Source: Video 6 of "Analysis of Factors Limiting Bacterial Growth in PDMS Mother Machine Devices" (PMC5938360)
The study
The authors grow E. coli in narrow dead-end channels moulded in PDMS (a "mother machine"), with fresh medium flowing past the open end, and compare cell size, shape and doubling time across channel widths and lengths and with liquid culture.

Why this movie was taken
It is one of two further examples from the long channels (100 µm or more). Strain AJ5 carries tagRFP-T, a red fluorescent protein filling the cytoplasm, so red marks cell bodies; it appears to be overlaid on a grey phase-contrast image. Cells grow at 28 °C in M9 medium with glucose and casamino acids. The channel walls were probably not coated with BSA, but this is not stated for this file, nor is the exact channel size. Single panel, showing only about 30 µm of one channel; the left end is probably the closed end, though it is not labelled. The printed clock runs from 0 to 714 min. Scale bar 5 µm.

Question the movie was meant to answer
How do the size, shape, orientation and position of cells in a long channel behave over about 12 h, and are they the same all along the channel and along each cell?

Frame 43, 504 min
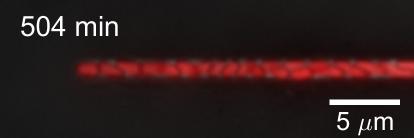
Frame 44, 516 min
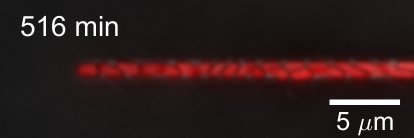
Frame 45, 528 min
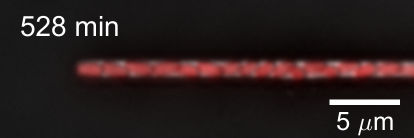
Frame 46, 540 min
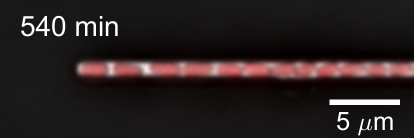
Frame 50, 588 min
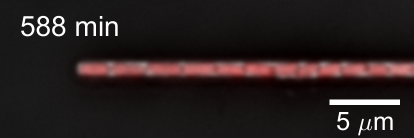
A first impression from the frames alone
The second release overshoots: cells leave the end wall and open fluid gaps that stored compression alone should not make. Seen: at 540 min the end cell sits slightly off the end wall and phase-bright gaps separate several deep cells. The first release at 108 min lengthened cells without comparable gaps. Established: compressed cells that push on one another stop pushing once the contact force is zero. Inference: something else moved them farther, such as a pressure drop or flow at the opening, drag or adhesion to the departing outer cells, or rebound of the PDMS wall. Fluid must also have reached the dead end past the cells or through another path. The two releases may therefore have different causes.

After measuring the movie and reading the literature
Sudden release pulls crowded bacteria apart
When a jammed row of bacteria in a dead-end channel suddenly slides outward, five of the six slides seen in four channels left liquid gaps between the deepest cells and behind the end cell; the one without gaps was the smallest.

What could not be tested comes first: the cause of the extra outward travel. The movie shows only about 18 µm of column, one frame per 12 min, with no pressure or flow record.

The observation itself holds. The deep cells are packed with no measurable gap through 528 min. At 540 min bright gaps totalling 1.85 µm appear (0.65-3.7 µm depending on threshold) and the end cell sits about 0.4 µm off its earlier place. The gaps are gone by 588 min. The first release, at 108 min, made none.

The second release has two steps. At 528 min the deep column is 18% longer with all cells touching; at 540 min it is 59% longer than before release, with gaps. The first release reached 24%.

Other channels show the same. Counting all releases in view, 5 of 6 events in 4 channels open gaps: Video 4 once, Video 5 twice, Video 7 once, this movie's second. The gap-free one has the smallest stretch, 24%; the five others stretch 39-90%. So slip size is enough to separate the two releases here, and two causes are not needed, though not excluded. Only one event lies on the gap-free side.

Two measurements went against a neater account. The amount each cell lengthens is not constant and depends on the gap threshold, so I withdraw a fixed lengthening limit. And across channels gap size does not follow stretch: Video 7 at 39% and Video 5 at 50% have more gap and retreat than this movie at 59%.

The first reader is right that cells pushing on one another should stop at zero contact force, so something carried the outer cells farther. Suction behind the departing plug, adhesion to it, and recoil of the widened outer wall are all open. The outer bulge does narrow by about 27%, but a shrinking channel cannot itself make liquid gaps. Release times differ among the four channels, but a shared run could not be shown, so a device-wide trigger is unlikely rather than excluded. Between 540 and 588 min deep boundaries hardly move, so gaps close mostly by growth in place.

The source paper, the only paper opened, reports the release, explains it by growth breaking adhesion, and pictures the same gaps in Figure 5A,B. Supplementary Figure 5 shows separated cells after a blockage clears in a BSA channel. The text read does not discuss the gaps. The finding is real and already pictured; what is left as new is the small tally of gaps against stretch.

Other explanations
1. Elastic rebound alone: fits the gap-free stages (18%, 24%), and does not explain liquid gaps or end-cell retreat in 5 of 6 events. About 10% as the whole account. 2. Device-wide pressure or flow event: release times differ in all 4 channels (main 96-108 and 516-540 min; Video 4 588-600; Video 5 180-204 and 636-648; Video 7 0-12). But a shared run could not be established, so this test is open. About 10%; a local flow event at one opening is not excluded. 3. PDMS wall rebound: red width falls from 1.52 to 1.11 µm in the outer bulge (27%) and from about 1.23 to 1.11 µm in the deepest segment (10%). It may push outer cells out, but it shrinks the channel and cannot itself make liquid gaps. Contributor about 40%; red width is only a proxy for wall position. 4. Different causes for the two releases: not needed, because the second release passes through a gap-free 18% stage like the first; not excluded either, since slip size could itself differ because of cause. About 20%. 5. Artefact or dark cell in the gap: under 5%; gaps close gradually, jammed frames read zero at all thresholds in the main movie, and gaps look like the empty ends in Videos 4 and 5.

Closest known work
PMC5938360 (source, opened) is the nearest and the only paper opened: same release and same gaps in Fig. 5A,B and Videos 4, 5 and 7. What is left as new is only the tally of gaps against column stretch over 6 events and the gap-free first stage seen here. Not opened, from search listings: PMC11809470 (yeast under growth-induced pressure, dry mass density), PMC5493932 (E. coli alignment in a slit), PMC9028424 (microchannel design), PMC4208374 (forces in E. coli microcolonies). None of their abstracts, as listed, describes release of a jammed row.

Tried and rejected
A bounded lengthening of 11-40% per event, claimed in my first version: withdrawn, because it shifts with threshold (-5 to 50% over thresholds 0.30-0.65 in the gapped events). At thresholds of 0.55 and above the measure also gives false gaps in jammed frames of Video 5 (0.74-2.5 µm), so 0.45-0.50 is the usable range there. Raw red edge for the end cell: mixes in phase signal. Focus and background correlations between movies to test for a shared run: in-channel lag-zero values -0.14 to 0.09, 0.34 for Videos 4 and 7; no positive control, so no conclusion. Video 7's matched boundaries were read from an enlarged picture and are coarser. Signal per matched segment in Videos 4 and 5 ranges 0.78-1.24, so their matching is approximate. Eight literature searches found nothing closer.

